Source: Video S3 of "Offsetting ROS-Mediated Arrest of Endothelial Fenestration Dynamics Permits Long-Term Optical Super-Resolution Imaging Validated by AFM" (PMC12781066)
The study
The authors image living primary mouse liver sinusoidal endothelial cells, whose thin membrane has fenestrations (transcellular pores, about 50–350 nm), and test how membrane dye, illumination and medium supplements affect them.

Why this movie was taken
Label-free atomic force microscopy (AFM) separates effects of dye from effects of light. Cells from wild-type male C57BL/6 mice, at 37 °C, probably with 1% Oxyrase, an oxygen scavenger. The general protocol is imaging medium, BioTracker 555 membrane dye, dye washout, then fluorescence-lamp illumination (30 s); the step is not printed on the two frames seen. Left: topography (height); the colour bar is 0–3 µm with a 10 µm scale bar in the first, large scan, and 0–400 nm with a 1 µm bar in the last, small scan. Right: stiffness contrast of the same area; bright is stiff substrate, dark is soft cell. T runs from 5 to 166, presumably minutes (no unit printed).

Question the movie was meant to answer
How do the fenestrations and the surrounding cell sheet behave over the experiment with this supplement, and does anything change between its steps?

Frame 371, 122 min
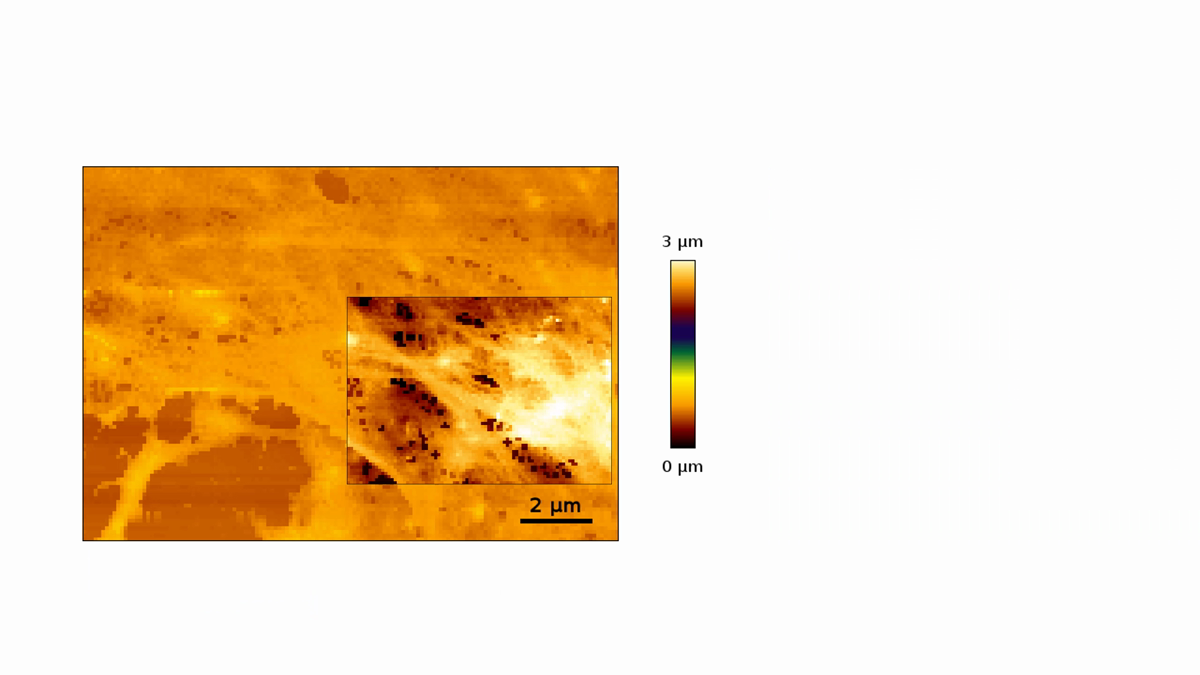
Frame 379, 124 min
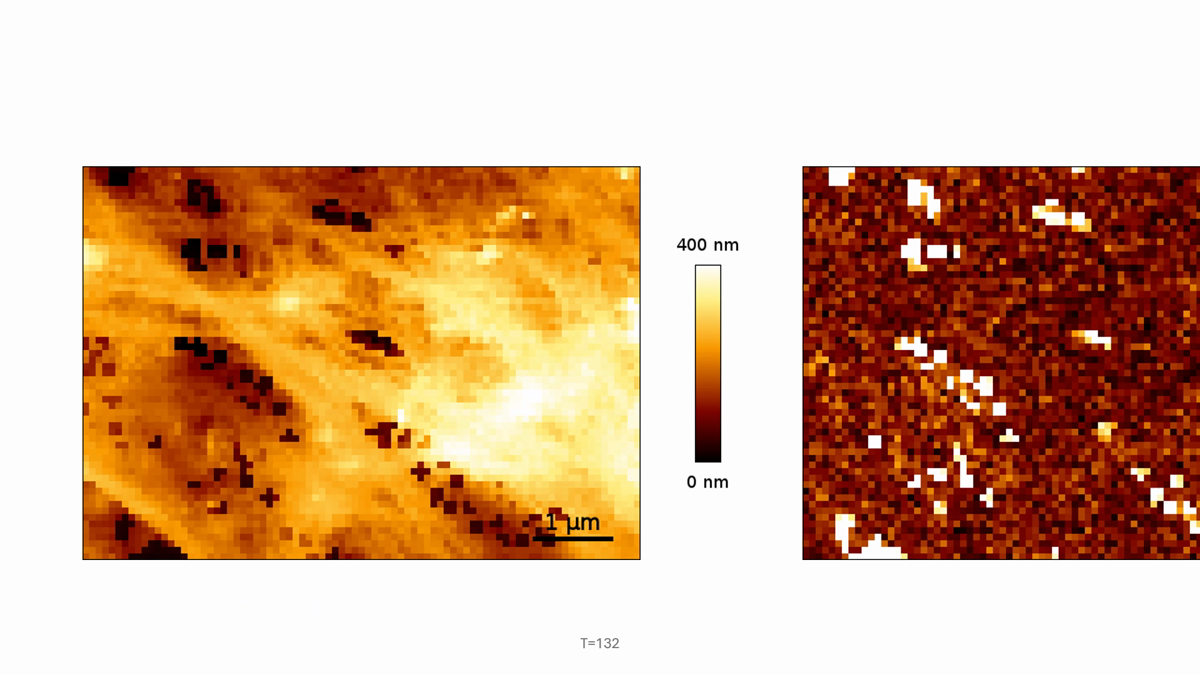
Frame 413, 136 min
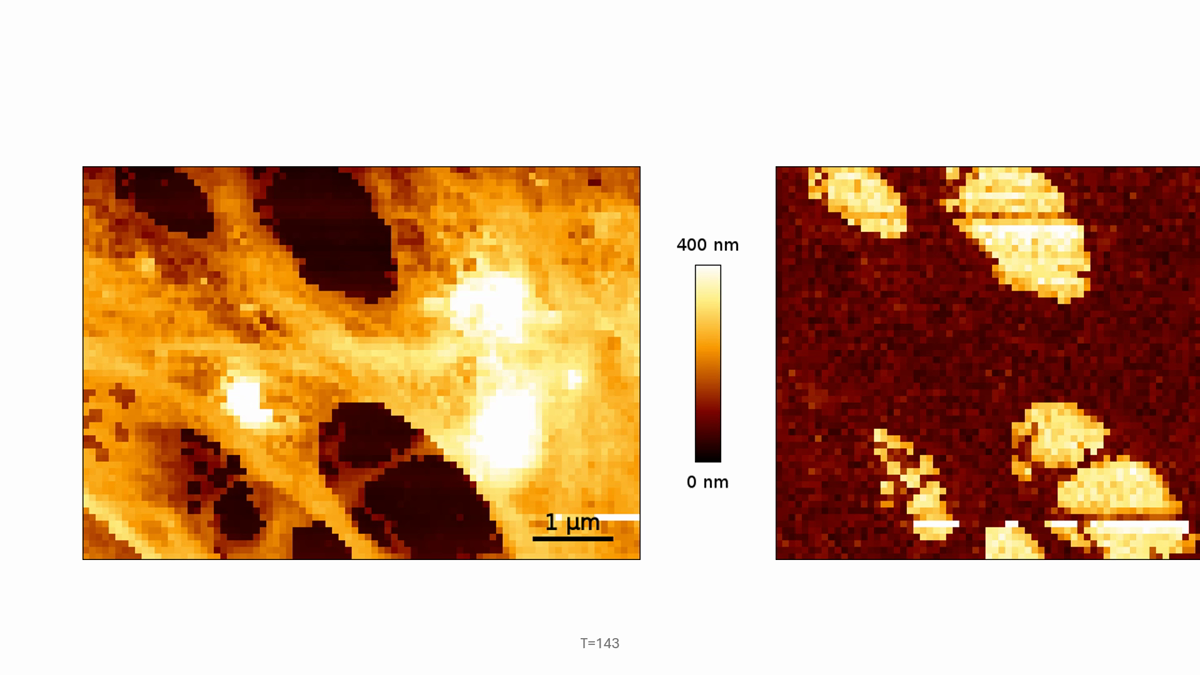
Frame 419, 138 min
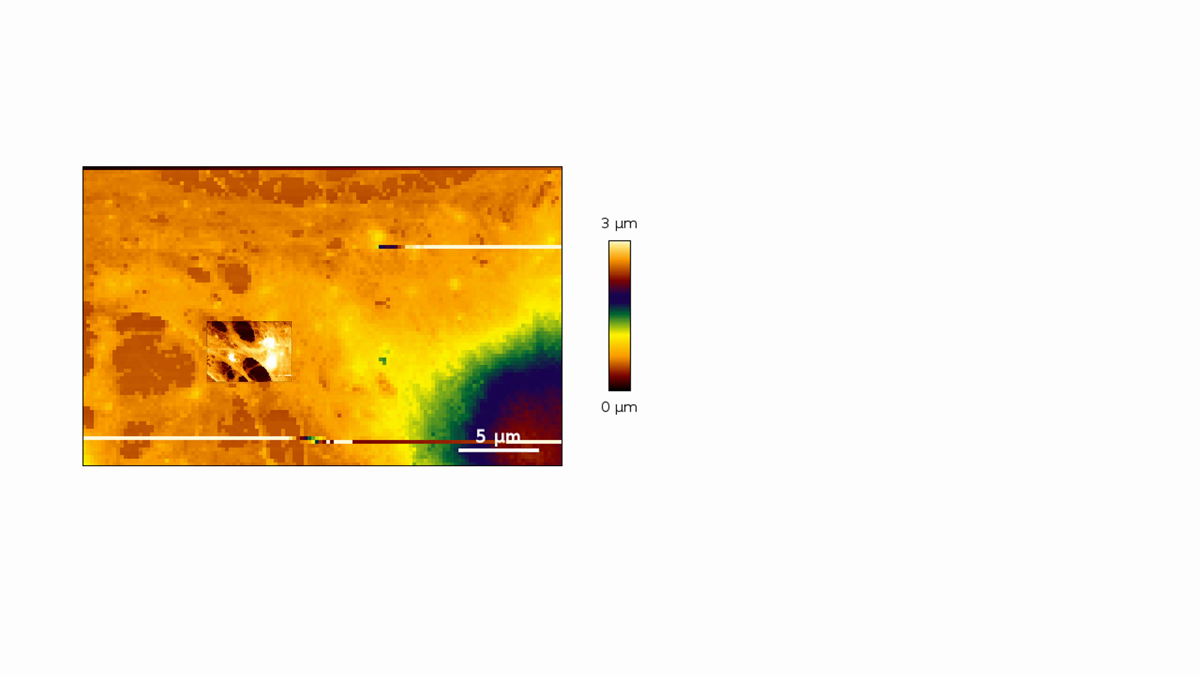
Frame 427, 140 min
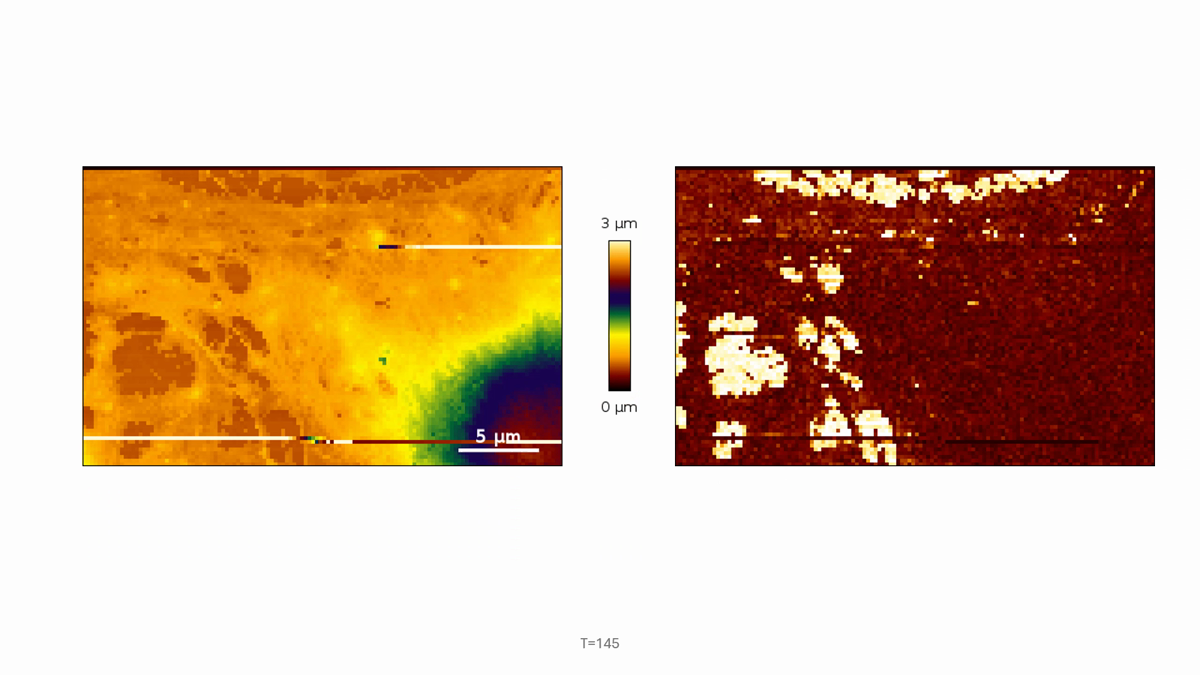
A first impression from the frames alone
Within about ten minutes fenestrated cytoplasm turns into smooth-edged gaps of 1-2 µm, while small pores nearly vanish from the cytoplasm between them. Seen: at T=133-137 the region holds many separate pits, a slit near the thick cytoplasm and holes under 1 µm. At T=143 several oval, uniformly stiff gaps of 1-2 µm stand near the slit, the foot plate and other pore clusters. The soft cytoplasm between gaps has almost no stiff specks, and only one plate still mixes pits with a hole. Established: thin endothelial cells can open large transcellular apertures by a dewetting-like process when contractility is altered. Inference: beyond some size a fenestration escapes the control that holds it at 50-350 nm and grows as an aperture, and the released tension or membrane lets neighbouring pores close. That would make pores and gaps competing states of one sheet.

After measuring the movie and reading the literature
Liver cell pores give way to wide gaps
In one region of one liver endothelial cell sheet given an oxygen scavenger, dye and light, existing small openings widened within minutes into gaps of about 1–1.5 µm while few small pores remained, but the paper already marks these gaps and similar ones were there before any treatment.

Not testable here: the cause. There is one Oxyrase movie, and no cell with Oxyrase alone, light alone, or no scanning. The claim covers one event in one field.

Liver sinusoidal endothelial cells are thin sheets perforated by fenestrations. The first reader saw a fenestrated edge turn into smooth gaps within about ten minutes, with small pores disappearing between them.

That is there in the pixels. Scale is unchanged. In the visible stiffness panel open area rises from 6% at T=132 to 10% at T=138 and 21% at T=143, and the largest opening from 0.43 to 1.55 µm. Small openings fall from 37 to 10. That fall survives a change of threshold from T=132 to 143, but not for the last step, and a noisy topographic pit count does not fall.

The gaps stand on former openings: 5 of 5 overlap openings of earlier scans, with 43–52% of opening pixels from T=135–138 inside the gaps against 19% by chance (p=0.011–0.019). The T=132 overlap is not significant (p=0.17). By eye, 4 of 6 matched openings are wider at T=143 than at T=138 and 2 narrower. Widening began by T=135, so it was not a single switch. Merging of the pore plate is likely but falls in an unscanned five minutes.

The idea of competing states with a critical size is not supported. Small pores and gaps are inversely related in this field (rho -0.93, n=6) and in control (-0.85, n=8), but not over all scans before the lamp (-0.17, n=25), and the sign reverses in the rinse step (+0.80, n=8). Pores also decline with no gaps at all. A 1.0 µm hole seems to narrow while a smaller slit widens.

Nor are gaps special to Oxyrase: 2 of 17 scans before rinsing had an opening of at least 0.9 µm, and the T=11 overview has larger ones. No new micrometre gaps appeared in the sampled fine scans of 3 other movies, none with Oxyrase. Tip damage remains possible but seems less likely.

The source paper reports this: Figure S10 prints the T=143 image with asterisks on the gaps, and the text gives gap formation as a limit of Oxyrase. The nearest earlier paper, PMC7311612, shows gaps forming in a live cell with loss of most fenestrae there; PMC519024 describes fused fenestrae of 0.3–2 µm within ten minutes in fixed liver. What remains is the minute-scale sequence, the overlap with former openings, and gaps already present before Oxyrase. The finding is real but ordinary.

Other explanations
1. Pores and gaps as competing states with a critical size (the reader's; about 10%). For: small-pore density against gap area gives rho -0.93 in this field (n=6), -0.85 in control (n=8), -0.63 overall; -0.55 in dye (n=9), -0.32 after the lamp in the first field (n=7) and -0.39 in the last field (n=7) have the same sign but are not significant. Scans are serial, not independent. Against: -0.17 for all scans before illumination (n=25) and +0.80 in the rinse step (n=8). Pores fall from 312 to about 170 per 100 µm² in dye with no gap, and from 99 to 45 in the last field with gap area steady. A 1.03 µm hole seems to narrow to about 0.6 µm while a 0.58 µm slit grows (identity inferred), against a one-way size threshold. The needed test, openings tracked faster, cannot be run here.
2. Tip damage as main cause (about 15%). For: streaks at T=138 and 143; growth inside the scanned window. Against: gaps of about 2 µm at T=145 that I place below the window (approximate alignment, no before image); no such gaps in the sampled NAC scans. Untested: unscanned cells.
3. Different field or display (about 5%). Against: same scale, and overlap with former openings above chance. For: weak registration, and altered contrast could hide faint pores.
4. Ordinary gap turnover (about 30% as a major contributor, overlapping with the favoured view). For: gaps in control and dye. Against: the 0.21 open fraction is above every other fine scan measured.

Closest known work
Nearest: PMC7311612 (opened), AFM of live LSECs: over about 80 min one untreated cell formed many gaps and most fenestrae in that part disappeared, with stiffening. Same pairing of gaps and pore loss; it shows two images. Left as new here: only the few-minute sequence and the overlap of gaps with former openings.
PMC12781066 (source, opened): same frame, same gaps marked.
PMC519024 (opened): fused fenestrae (gaps) of 0.3–2 µm within ten minutes of hepatectomy; cites that gaps may originate from fusion of fenestrae. Same size and time scale, fixed tissue. It makes origin from fenestrations an expected idea.
PMC9456121 (opened): actomyosin inhibitors enlarge fenestrations, structures up to 600 nm, with loss of others.
PMC5554186 (opened): live AFM of pores opening and closing; no gaps in the passages read.
PMC5490010, PMC10959525 (search only): endothelial macroapertures and dewetting; other cells and triggers.

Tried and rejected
Topographic pit count as an independent test of pore loss: did not fall (54 to 52) but is noisy and dominated by hole edges. Correlation over all scans as support for competing states: strong in control and in this field, absent or reversed elsewhere, scans not independent. Aligning the T=126 and T=145 overviews to test gaps outside the scanned window: only approximate, no usable before image. Rigid shift as explanation of T=143: small best shift and 5 of 5 gaps on former openings. Overlap with T=132 openings: not significant (p=0.17).

